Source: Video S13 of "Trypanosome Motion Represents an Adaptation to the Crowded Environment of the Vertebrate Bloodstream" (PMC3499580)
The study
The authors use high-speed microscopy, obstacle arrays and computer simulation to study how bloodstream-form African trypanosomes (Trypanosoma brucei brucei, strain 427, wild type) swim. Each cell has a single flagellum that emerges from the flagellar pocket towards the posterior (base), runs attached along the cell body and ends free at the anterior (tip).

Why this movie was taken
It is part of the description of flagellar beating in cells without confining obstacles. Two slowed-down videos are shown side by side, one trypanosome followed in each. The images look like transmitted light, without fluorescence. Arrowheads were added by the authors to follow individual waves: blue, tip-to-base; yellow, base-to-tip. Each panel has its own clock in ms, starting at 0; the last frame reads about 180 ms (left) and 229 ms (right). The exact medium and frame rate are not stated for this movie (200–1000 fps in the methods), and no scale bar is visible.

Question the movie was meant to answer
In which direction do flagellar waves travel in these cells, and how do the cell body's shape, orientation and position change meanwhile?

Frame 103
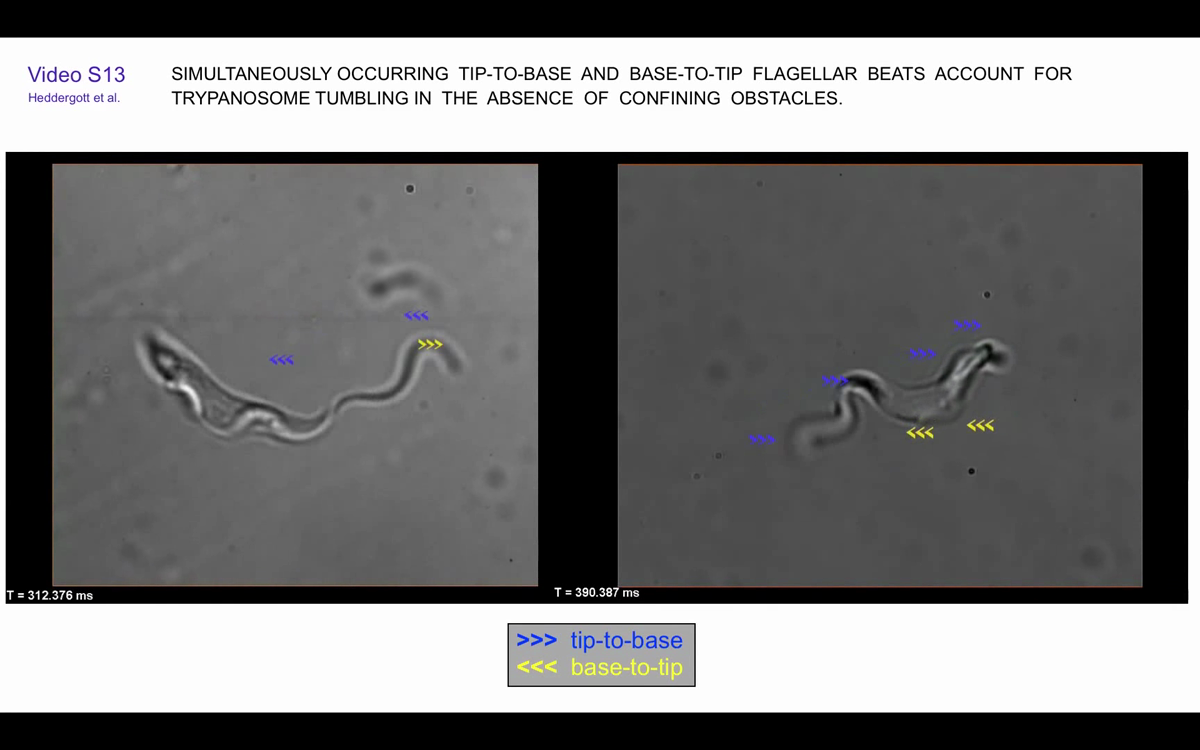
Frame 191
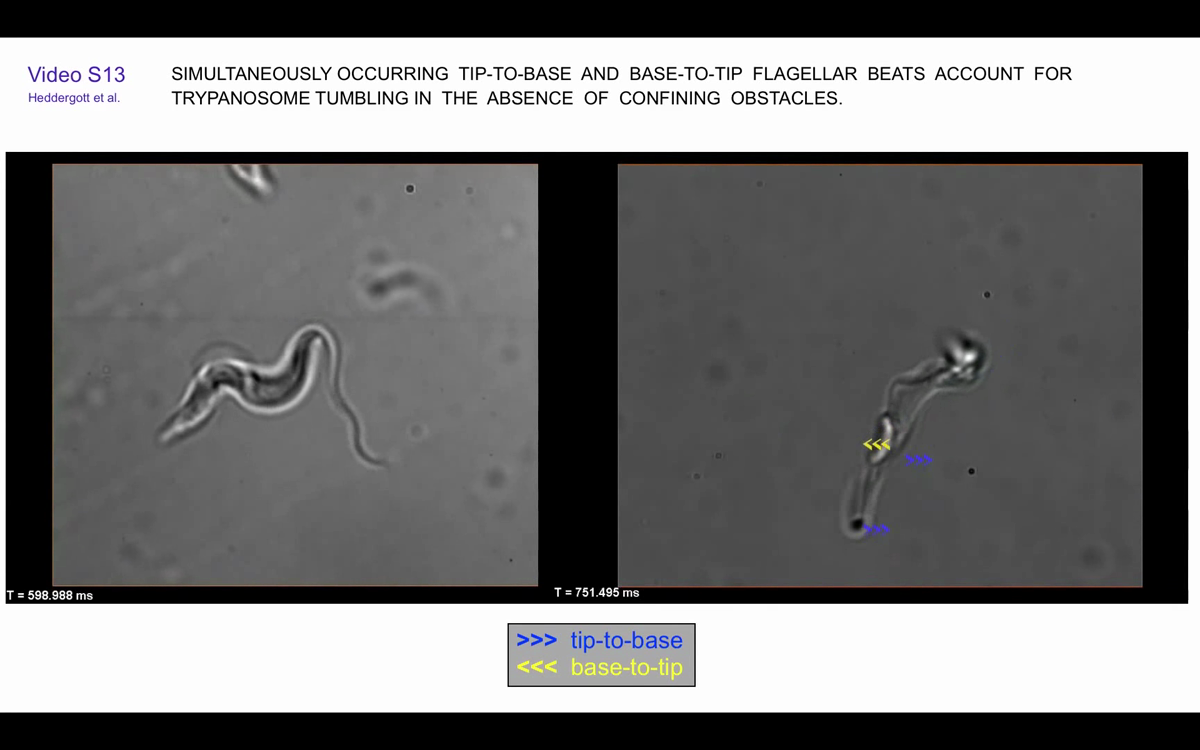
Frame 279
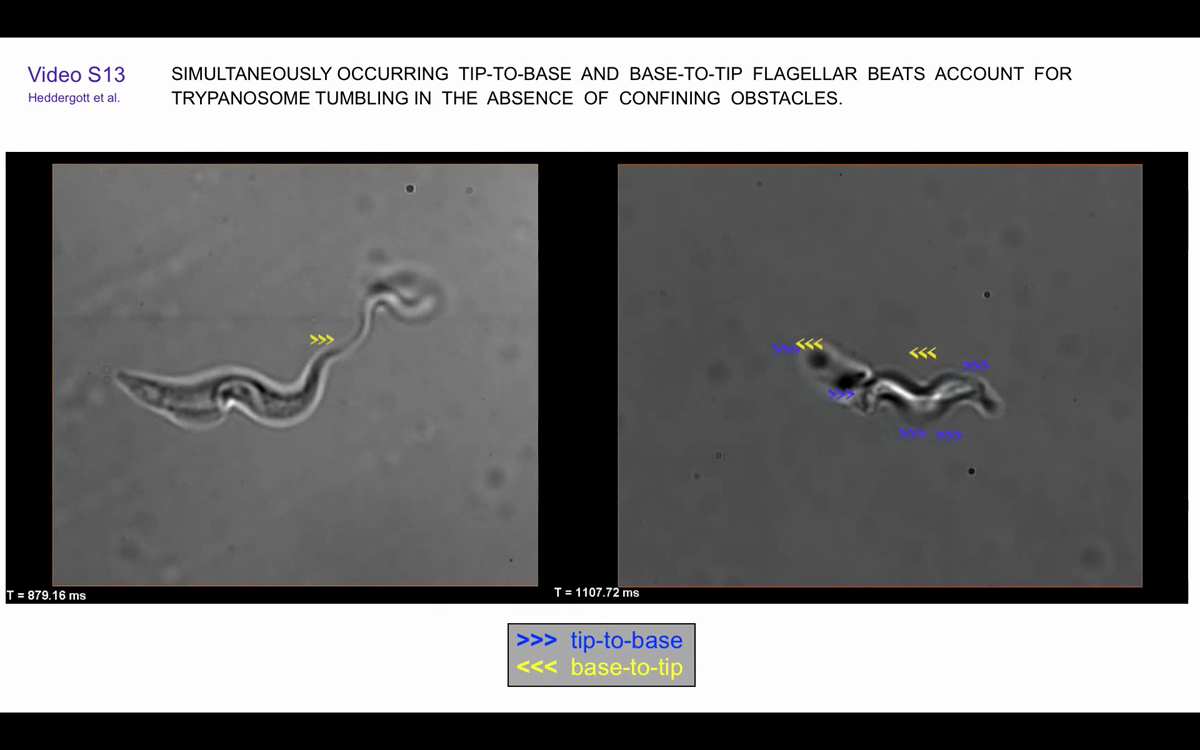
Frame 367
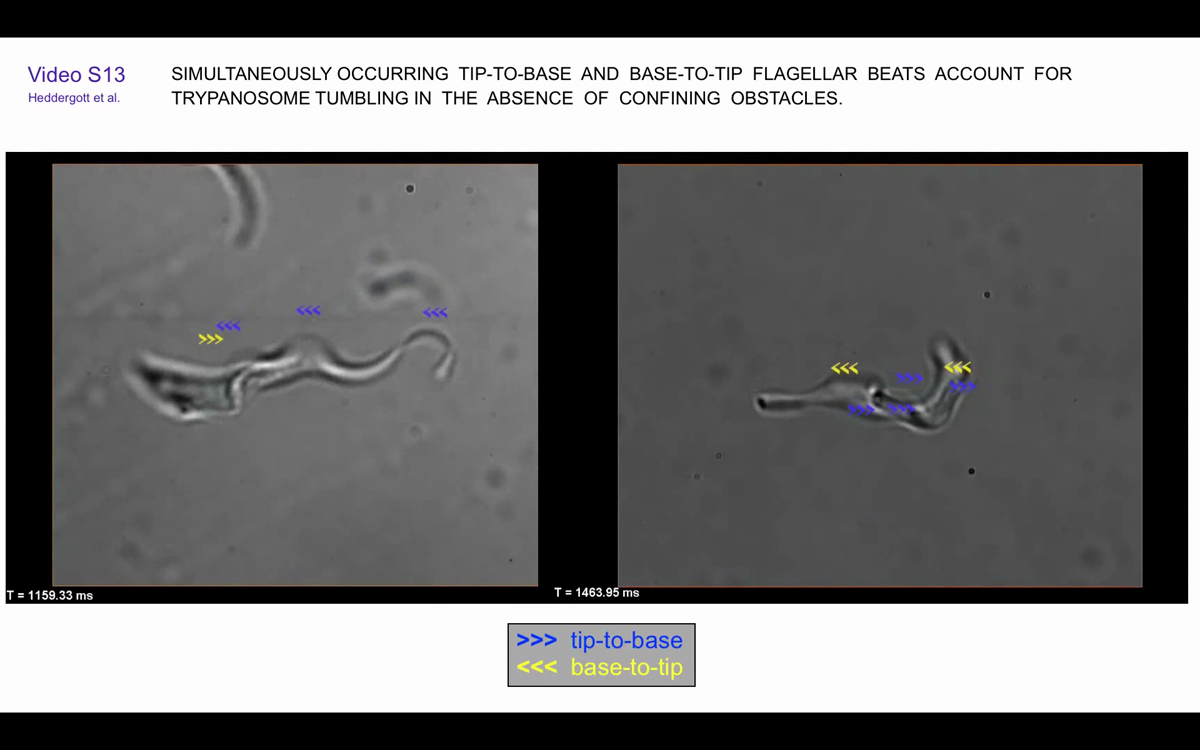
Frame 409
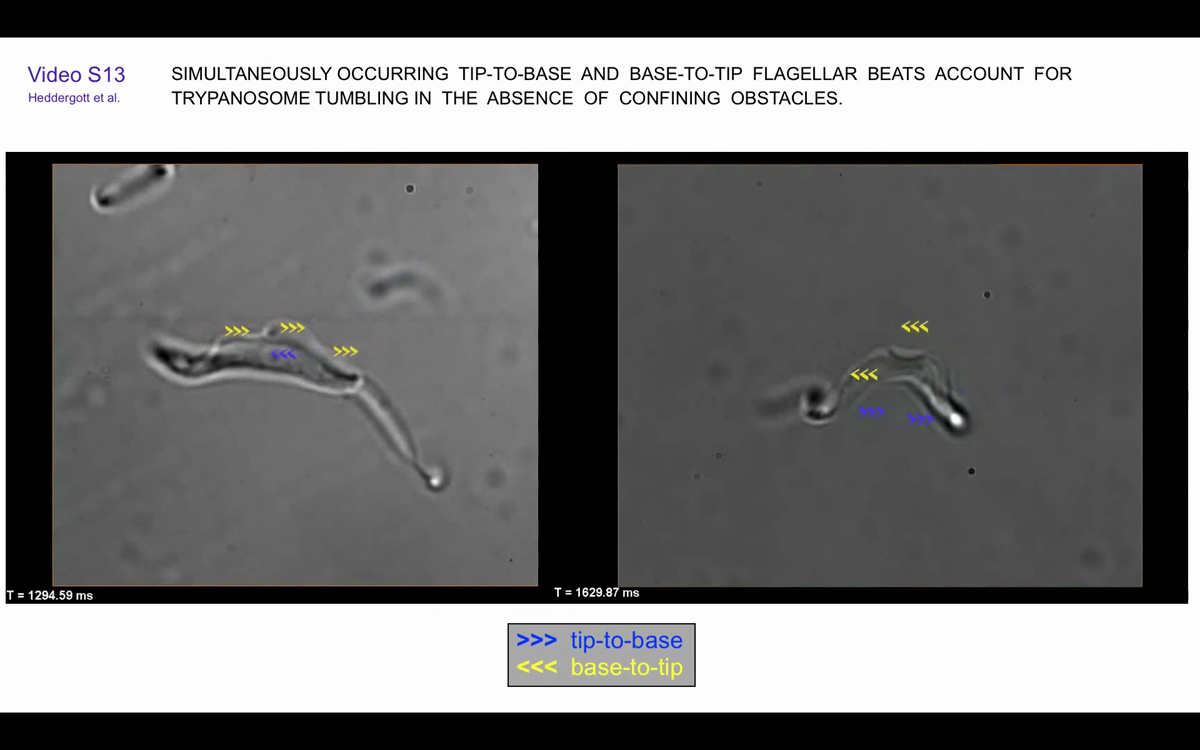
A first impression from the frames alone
The body holds a nearly static bend for about half a second while the distal flagellum keeps beating; tip-to-base waves cross the body only once that bend flattens. Seen: from about 430 to 1000 ms (left clock) the mid-body hump and notch stay at nearly the same distance from the posterior (frames 178, 198, 217, 237, 257, 277, 296). The slender anterior meanwhile hooks and re-extends many times. The notes record unmarked tip hooks every 45-48 ms that fade before the thick body. By frames 316-336 the notch flattens, and from about 1018 ms marked tip-to-base bends run through the body. Established: flagellar bends normally propagate, so a long-held bend beside a beating segment is not plain wave travel. Inference: the attached axoneme may enter a locked or stalled state that blocks incoming distal waves, with its release opening the body to them. This would be a gate separating local tip flicking from whole-cell waves. The background and notes do not explain it.

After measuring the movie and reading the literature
Trypanosome body holds bend while tip keeps flicking
In one tumbling trypanosome the body keeps slow, almost frozen bends for over half a second while the flagellum's end keeps flicking, and the flicks die out before reaching the body until regular tip-to-base beating restarts; the authors' caption and a later 3D study already describe this kind of state.

The claim that a body bend gates waves needs many cells, a resolved flagellum in 3D and a perturbation. None is possible here: this is one cell with one release, so cause is untested.

A trypanosome swims forward by sending bends from the flagellar tip back along the body. The first reader saw the body of one tumbling cell hold a bend while the tip kept flicking, and proposed a lock.

The hold is real. In the curvature kymograph the body's shape correlates 0.64 with itself 50 ms later at 430-1010 ms, against -0.23 to 0.16 in the other windows. Tip flicks that travel as far as the body end number 0 of 17 during the hold (1 of 17 at the loosest threshold), against 8 of 8 just afterwards and 8 of 9 and 8 of 10 later. The restart is sharp and runs tip-to-base.

Several measurements go against the first reading. The bend is not at a constant distance: the notch sits at 72-79 px until about 660 ms, then reaches 145 px by 1019 ms. Bends creep outward at 0.04-0.56 px/ms, though one ridge did not move; rolling of the body may contribute. Flicks also failed earlier, 0 of 9 at 20-250 ms, when the body was not held. Most ended in the free flagellum, short of the body. Waves through the thick body afterwards could not be shown from the midline. Notch flattening and restart nearly coincide.

One measurement goes against my own reading. I had taken weak tip beating as a reason the flicks fail. Yet hold flicks as large as the released waves still did not travel, 0 of 9 against 8 of 8. Something about propagation differs, so a block somewhere in the flagellum is not excluded; a block at the body bend is just poorly supported.

The best description is an intermittent halt of tip-to-base beating with very slow base-to-tip bending. A labelled halt in Video S12 shows similar slow body bends, in 1 of 2 movies opened and only by eye and rough tracing.

This is largely known. The movie's caption says waves can halt completely with only the most anterior flagellum bending. Figures 1-5 and 7 do not show it. Walker and Wheeler reported a proximal flagellum that 'locks' tumbling procyclic cells in a curve while the distal part beats, in 75% of 28 cells. Bargul and colleagues saw T. vivax beats that did not propagate along the body. What is left is the outward creep and abrupt exit in one bloodstream-form cell.

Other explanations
(1) Gate: the held body bend blocks incoming waves and its release admits them, about 12%. For: flicks as large as the later ones still fail. Of the hold flicks with tip amplitude at or above the weakest released wave (17.9), 0 of 9 reach arc 220, against 8 of 8 after, so small amplitude alone does not explain the failure. Against: flicks also fail before the hold is established, 0 of 9 at 20-250 ms; most end at arc 256-312, some 40-100 px or more short of the body; one near-simultaneous transition cannot order cause and effect. A block by slow bends in the free flagellum itself is not excluded. (2) Body roll makes the helically attached flagellum's notch appear to move: not excluded as a contributor to the drift, about 25%. For: body changes from S to crescent at about 740-815 ms, half-turn flagellum path and rotating views. Against: a bend also creeps along the free flagellum. (3) Body stiffness damps waves: possible, suggested in PMC6737910, but flicks stop in the free flagellum. (4) Fixed body shape in all states: rejected. (5) Frozen frames or tracing failure: frames in the interval change and the same tracing finds the later train.

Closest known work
Nearest: PMC6737910 (Walker & Wheeler 2019, opened in passages). In tumbling procyclic T. brucei the proximal flagellum 'locks' the cell in a curve while the distal part beats; proximal half motionless in 75%, n=28; outer-dynein asymmetry or stiffness suggested. Same: curved held body beside a beating distal flagellum. Differs: procyclic form, reversed distal beat at about 5 Hz; release not described in the passages read. PMC4752354 (Bargul 2016, passages): T. vivax beats continuing while the wave was not propagated along the body; incomplete reverse waves; T. brucei stops and 5 Hz reverse beats. PMC5570225 (passages): halts and reversals in the tsetse. PMC12637542 (passages): proximal curling beside a beating distal part in Leishmania dynein mutants. Left as new: only the slow outward creep and abrupt exit in one bloodstream-form cell.

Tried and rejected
Lag search over +/-38 ms was ambiguous, replaced by phase per 10 px. Hold spectral peak of 8.6 Hz not used: at the edge of the search band and mixed with slow bends. My earlier point that tip amplitude doubles at release was tested: true for RMS in well-traced windows (about 21 against 10-13 x1e-3), but amplitude-matched flicks still fail, so it is withdrawn as an argument against the gate. Mann-Whitney p of 8e-5 to 3e-3 is descriptive only, since events come from one cell and one transition. Midline curvature cannot test waves in the thick body. Right-cell and S12 tracing only qualitative.

